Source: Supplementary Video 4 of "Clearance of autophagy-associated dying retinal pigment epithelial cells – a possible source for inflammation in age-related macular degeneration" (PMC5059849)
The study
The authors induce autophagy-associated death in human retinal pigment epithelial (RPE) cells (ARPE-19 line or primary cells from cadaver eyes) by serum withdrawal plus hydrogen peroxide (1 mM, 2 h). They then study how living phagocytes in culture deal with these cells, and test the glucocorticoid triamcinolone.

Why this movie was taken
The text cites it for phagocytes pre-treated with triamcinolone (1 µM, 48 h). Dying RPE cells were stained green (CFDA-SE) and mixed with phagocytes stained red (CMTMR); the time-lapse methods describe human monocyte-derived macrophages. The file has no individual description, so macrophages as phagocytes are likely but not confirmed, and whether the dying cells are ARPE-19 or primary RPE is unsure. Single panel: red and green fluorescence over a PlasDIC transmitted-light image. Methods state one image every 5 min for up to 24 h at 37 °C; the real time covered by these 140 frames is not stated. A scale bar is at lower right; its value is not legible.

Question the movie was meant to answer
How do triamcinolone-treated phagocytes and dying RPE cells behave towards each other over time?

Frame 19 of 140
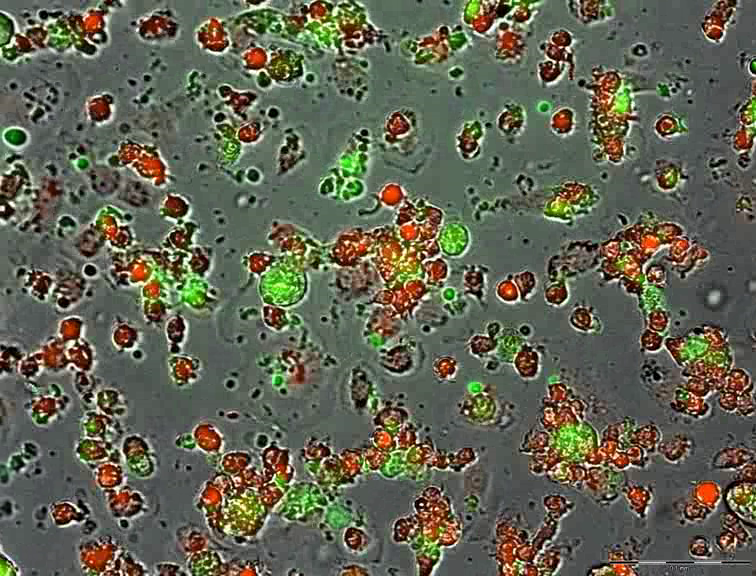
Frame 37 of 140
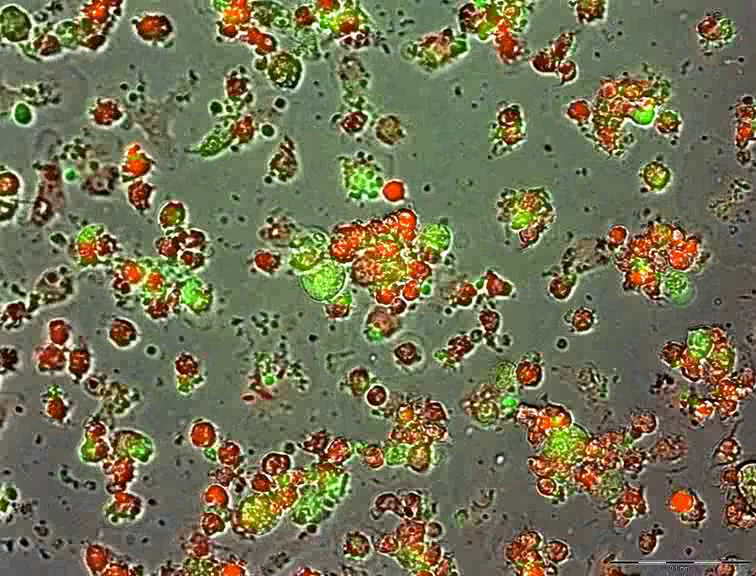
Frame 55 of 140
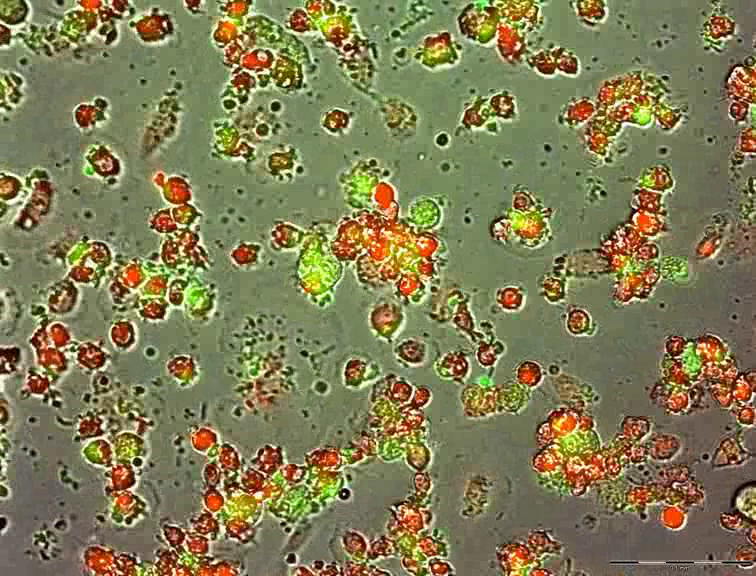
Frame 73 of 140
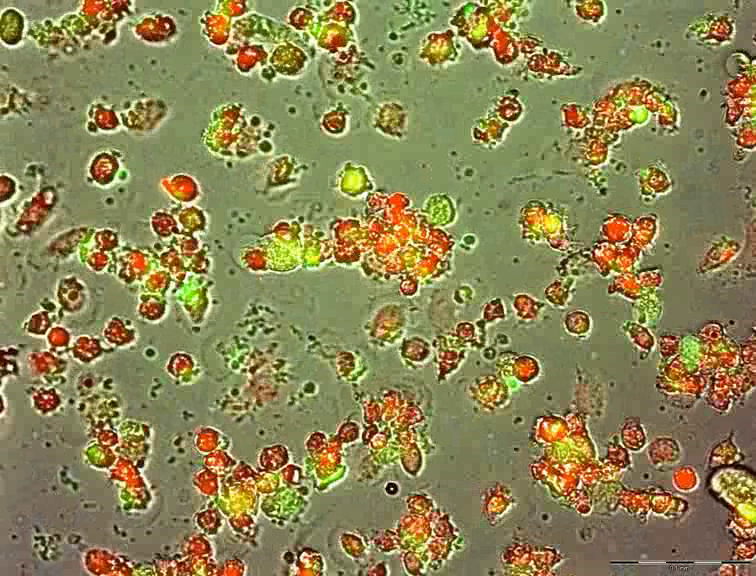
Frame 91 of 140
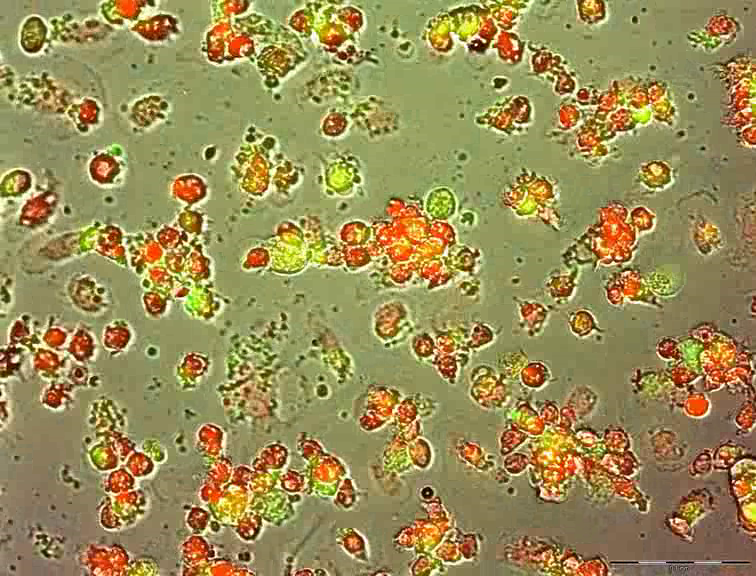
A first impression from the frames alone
A sealed RPE fragment stays bright for hours, then its signal vanishes soon after it reaches phagocytes. Seen: an apparently continuous small sphere stays compact and very bright from about frame 16 to frame 84, long after the large RPE bodies have emptied. It reaches the lower-right phagocyte aggregate by frame 88, is still visible at frames 91-92 and is not visible as a bright sphere at frame 96. Known: CFDA-SE products are fluorescein-type dyes that dim in acid. Inference: loss so soon after contact could be uptake and phagosome acidification, which would make this a stronger uptake candidate than any large body. It also suggests that prey small enough to swallow is cleared while whole cells are only held. Rupture, or movement above or below the focal plane, would look the same. This is one event.

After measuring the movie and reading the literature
Glowing cell fragments vanish suddenly, swallowed or not
A small green piece of a dying retinal cell stays bright for dozens of frames beside phagocytes and then vanishes, but in the same movie two similar pieces lying outside red phagocytes vanish just as suddenly, so the disappearance does not show that it was eaten.

What cannot be settled comes first. This movie has no marker of membrane integrity, pH or depth, and a survival rate for spheres before and after phagocyte contact could not be computed. The cause of the disappearance is therefore inference.

The sighting itself holds. A small CFDA-SE-filled sphere settles against a granular cell by about frame 18 and stays compact and bright while large dying bodies nearby dim. It was detected in 72 of 75 frames from 13 to 87, with two joins made by eye. After about 65 frames beside its neighbours it comes loose, meets an orange phagocyte of the lower-right aggregate at frame 88, is last seen at 93 within that cell's projected outline, and is gone at 94.

Green-minus-red falls stepwise over these frames, which resembles slow quenching. Most of that is overlay: red beneath the sphere rises while raw green stays at 209-237 until frame 92. The real loss takes about one or two frames, and coarse colour compression forbids a finer statement.

Of five spheres followed to their loss, four go within one or two frames and one (T18) fades over about ten with its outline kept. Two of the four abrupt losses happen outside red phagocytes: T11 is free at frame 31 and leaves a faint dark dot at 32; T23 disappears between 130 and 131. That is the refutation the first reader named, though both had been near phagocytes earlier. Floating away is not excluded for T23, and T21 lies on the field border.

I favour membrane failure for the named sphere, at only about 40%. Uptake hidden by red signal or focus has about 30%, uptake with acid dimming about 25%, display or bleaching about 5%. For uptake speak the position at frame 93 and weak green peaks near the receiving cell at frames 120 and 130. The idea that small prey is cleared while whole cells are merely held is not supported: three of three small spheres or groups examined also stayed beside phagocytes for tens of frames.

Nothing clearly similar was found in three other movies, incompletely searched. The source paper gives engulfment percentages in Figure 4 and Supplementary Figure 1 and no fragment fates in the passages read. Fragment rupture and acid dimming are both known. A pH-stable second prey dye, a leak marker and z-stacks would decide.

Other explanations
1. Uptake followed by acid dimming (first reader), about 25%. For: loss 5-6 frames after contact, spot within the outline at 93. Against: raw green hardly changes to frame 92; T11 vanishes while free. The true frame interval is not stated.
2. Uptake or movement with the sphere hidden above or below strong red signal or out of focus, about 30%. For: widefield overlay, an orange body in that cell since at least frame 60, coarse colour blocks, weak later green peaks. Against: no comparably strong peak returned in the frames printed.
3. Bleaching or display scaling as cause of the sudden loss, about 5%. The background rises (median green 79 to about 147) and lowers contrast, T23's especially, but does not remove one sphere in a frame.
'Small prey is cleared while whole cells are only held': not supported. 3 of 3 small spheres or groups examined for long contact (S; T23 from at least frame 54 to 130; T14 with neighbours) spent tens of frames beside phagocytes without visible uptake. T23's transfer between two phagocytes near frames 94-100 is inferred from spaced frames.

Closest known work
Nearest: PMC12401683 (passages opened): sealed apoptotic bodies later rupture, regulated by NINJ1, and fragments are called 'bite-sized' for phagocytes. Same: released fragments can lose membrane integrity. Differs: apoptotic macrophages, isolated bodies, LDH and dextran assays. What is left as new: only a description of a few RPE fragments persisting beside phagocytes and vanishing, cause unproven.
PMC11024195 (passages opened): eGFP in engulfed cargo dims in acid phagosomes. Differs: has a pH-stable partner, absent here.
PMC7612538 (search result only): live tracking of corpse uptake in fly embryos, with heterogeneous macrophages.
PMC6396166 (search result only): H2O2- or heat-killed thymocytes are engulfed as well as apoptotic ones.

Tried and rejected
Fixed-threshold census: stops seeing late spheres as background rises (T23 drops out at 69 though visible to 130), so no survival rate before versus after contact could be computed; that test is missing. The backward track of S jumps to a large body before about frame 13 and to another spot at frame 80 (corrected by eye). Colour of the receiving phagocyte is not diagnostic: it held an orange-yellow body by frame 60. Automatic matches for T23 after 131 are other bright objects. T14's final fate was not resolved.

